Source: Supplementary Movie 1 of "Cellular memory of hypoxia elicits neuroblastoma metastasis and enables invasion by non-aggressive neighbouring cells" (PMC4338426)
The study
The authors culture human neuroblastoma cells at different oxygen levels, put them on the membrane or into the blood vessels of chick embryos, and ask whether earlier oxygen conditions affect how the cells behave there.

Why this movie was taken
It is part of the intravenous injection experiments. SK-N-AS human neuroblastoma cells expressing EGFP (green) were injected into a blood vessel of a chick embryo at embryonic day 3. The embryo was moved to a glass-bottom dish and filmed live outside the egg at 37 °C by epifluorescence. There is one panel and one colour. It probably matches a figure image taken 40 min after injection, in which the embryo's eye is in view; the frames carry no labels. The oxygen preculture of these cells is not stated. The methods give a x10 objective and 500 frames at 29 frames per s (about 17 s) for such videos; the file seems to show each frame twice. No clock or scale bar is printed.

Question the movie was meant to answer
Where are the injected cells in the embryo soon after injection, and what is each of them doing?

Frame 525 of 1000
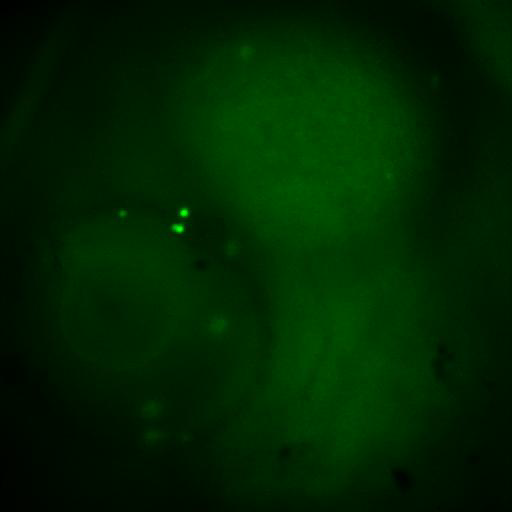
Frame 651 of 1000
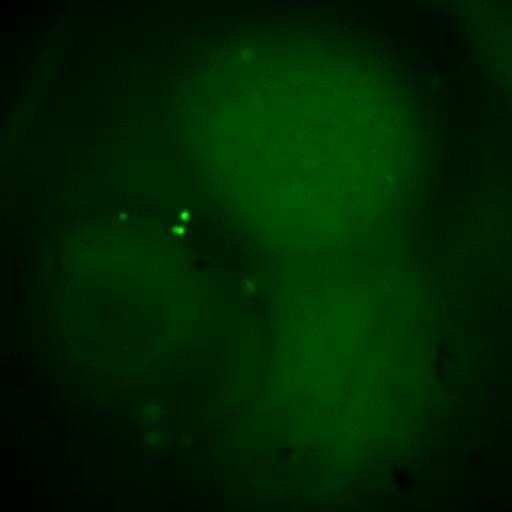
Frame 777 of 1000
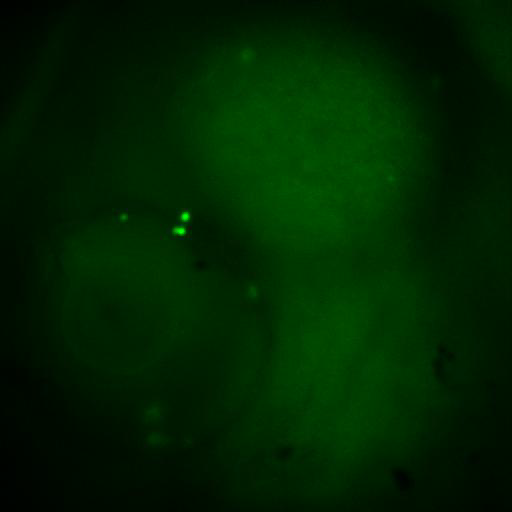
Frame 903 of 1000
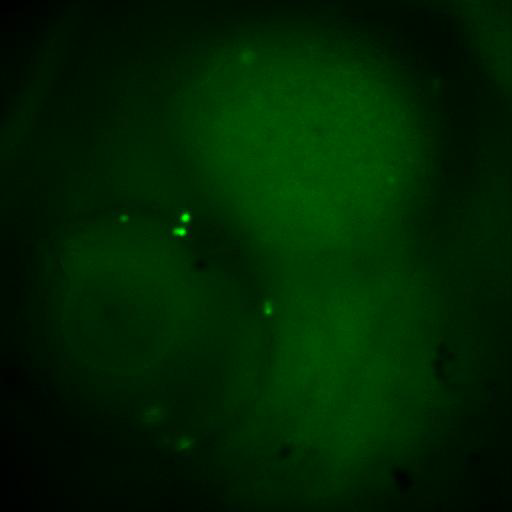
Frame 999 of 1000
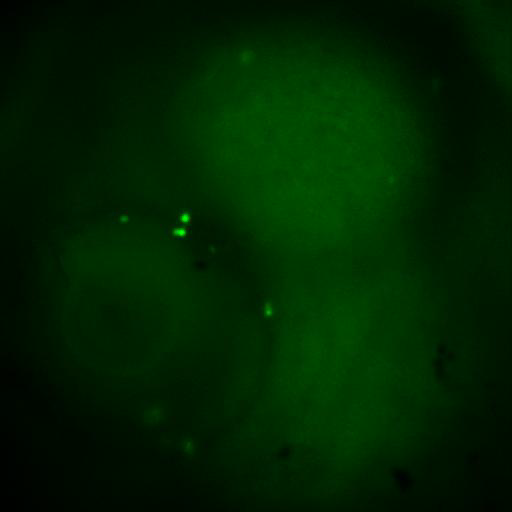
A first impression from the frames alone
A cell creeps in small forward steps, jumps, then jams as an elongated body with a brighter leading end. Seen: after stopping at about frame 542 the cell advances slowly along its earlier course, relative to the resting cells, until about frame 799. It then covers over two cell diameters, partly in one burst, sharpens, lengthens along its path and almost stops (frames 856-999), with a bright leading end and a dim trailing part. Established: this pace is far above tumour cell crawling. Inference: pulsatile pressure may ratchet a deformable cell into a tapering vessel, or it may roll on adhesive bonds. The bright end could be a cell body ahead of a trailing tail, a second cell, or a part closer to focus.

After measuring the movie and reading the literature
An injected cancer cell inches, jumps and stops
One cancer cell injected into a chick embryo's blood crept forward unevenly for about four and a half seconds, jumped about one and a half cell widths, narrowed and nearly stopped, as a cell pushed through tight vessels might, with no visible link to the heartbeat.

Cancer cells carried in blood stop when they become stuck or bind the vessel wall, and the moment of stopping is seldom filmed at video rate. Here human neuroblastoma cells were filmed around the eye of a day-3 chick embryo. Nothing marks the vessels or nuclei, so what holds or releases a cell cannot be tested.

The reported event is real, in one cell. It arrives at frames 523-529 and halts between eye and brain. Measured against a resting cell, it then creeps for 4.5 s at about a third of a cell diameter per second (2.5 px/s, control 0.03). Motion is uneven and clearly forward over several frames, but brief backward steps occur, so strictly forward steps are not shown. At frames 803-805 it leaps almost one diameter within 34 ms, and by 813 has covered one and a half. It then narrows, lengthens only 6-8%, and nearly stops with its bright end leading.

Two features need caution. Its light doubles at the jump while other resting cells do not brighten, which suggests a change in depth or overlying tissue. And it was just as elongated, though blurred, while creeping; it looked round only briefly after the jump. The stretched shape is therefore weak evidence for jamming. Constant light afterwards argues against a second cell joining, but not against two cells travelling together.

The suggested pulse ratchet finds no support: tissue brightness pulses at 2.26 Hz and creep ignores it (p 0.91). Simulations show that mostly beat-locked steps would have been caught, weak ones missed.

One other cell here stops, runs, creeps and is swept off. A third candidate was dropped because it landed on an existing spot. In the second movie, 19 of 21 resting cells barely move.

I favour passive passage of a deformable cell through tight or branching vessels (about 65%), with rolling on adhesive bonds the main rival (about 25%).

The paper states only that some cells had settled while others circulated. Its Figure 3c appears to show this cell, unarrowed, where it lay around frames 829-845, still advancing (my mapping). Its scale bar seems wrong by about tenfold.

The nearest known result is size-limited lodging of injected melanoma cells at bends and branches in adult zebrafish. What remains new is a fast time course in one cell of one embryo: an example of a familiar process, of modest interest.

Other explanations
1. Rolling or stick-slip on adhesive bonds in a wider vessel, about 25%. For: uneven steps, slow speed. Against: narrowing and near-stop. Untested, no vessel or adhesion label.
2. Tissue drift, under 2%: control slope 0.03 against 2.5 px/s. Other resting spots do drift: a blurred resting cell shifts 1.8 px sideways over the period, and distant spots 4-5 px in raw position, close to the reference cell's own 5 px.
3. Doubling of light at the jump is a change of depth or overlying tissue, about 85%: complete in three frame intervals, absent in other cells. The same cause may contribute to the later narrowing, though flux then is constant.
4. Two cells: a second joining after the jump, about 5% (flux constant within 1.5%). A pair moving together throughout, or two overlapping cells separating in view, is not excluded, about 10%.
5. Active crawling, under 1%: too fast.

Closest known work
Nearest, PMC5613480 (opened): injected melanoma cells in adult zebrafish lodge mostly at bends and branch points (73% of 170) and are wider than the narrowest adjacent vessel. Same: early arrest after injection, attributed to size. Differs: labelled vessels; no second-by-second creep and jump in the passages read. What is left as new is only the fast time course, in one neuroblastoma cell at the chick eye margin.
PMC7411039 (opened in part): breast cancer cells in zebrafish average 63.6 µm/s in vessels, get stuck in small ones and can elongate; no comparable track in passages read.
PMC9072532 (opened in part): MCF-7 cells pushed through capillary-sized channels elongate, some irregularly with possible adhesion; in vitro, one frame per 2 min.
PMC8222393 (opened in part): arrest and endothelial remodelling; no stepwise motion in passages read.
PMC13115945 (abstract only): melanoma rolling and arrest through VLA-4/VCAM-1 under flow; supports the rolling rival.

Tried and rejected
Beat-locked ratchet: negative, power limited. The resting cell did not pass the lock test (0.42, p 0.59), so only simulated steps serve as positive control. A 13.4 Hz flicker in brightness and position was treated as a recording artefact and kept out by band-passing. A centroid track of a brain-side spot wandered and was discarded. Phases of jumps show no evident common phase, too few for a test. The lower-left cell was withdrawn as a third example of creep after a check showed a spot already at its landing site. My earlier statement of forward-only motion was narrowed after unfiltered data showed brief backward steps. Aperture flux fell from 3982 to 3271 just before the jump, unexplained. The upper cell's arrival coincides with the lower cell's release (frames 523-531): one coincidence, not pursued. The lower cell is lost after frame 597.

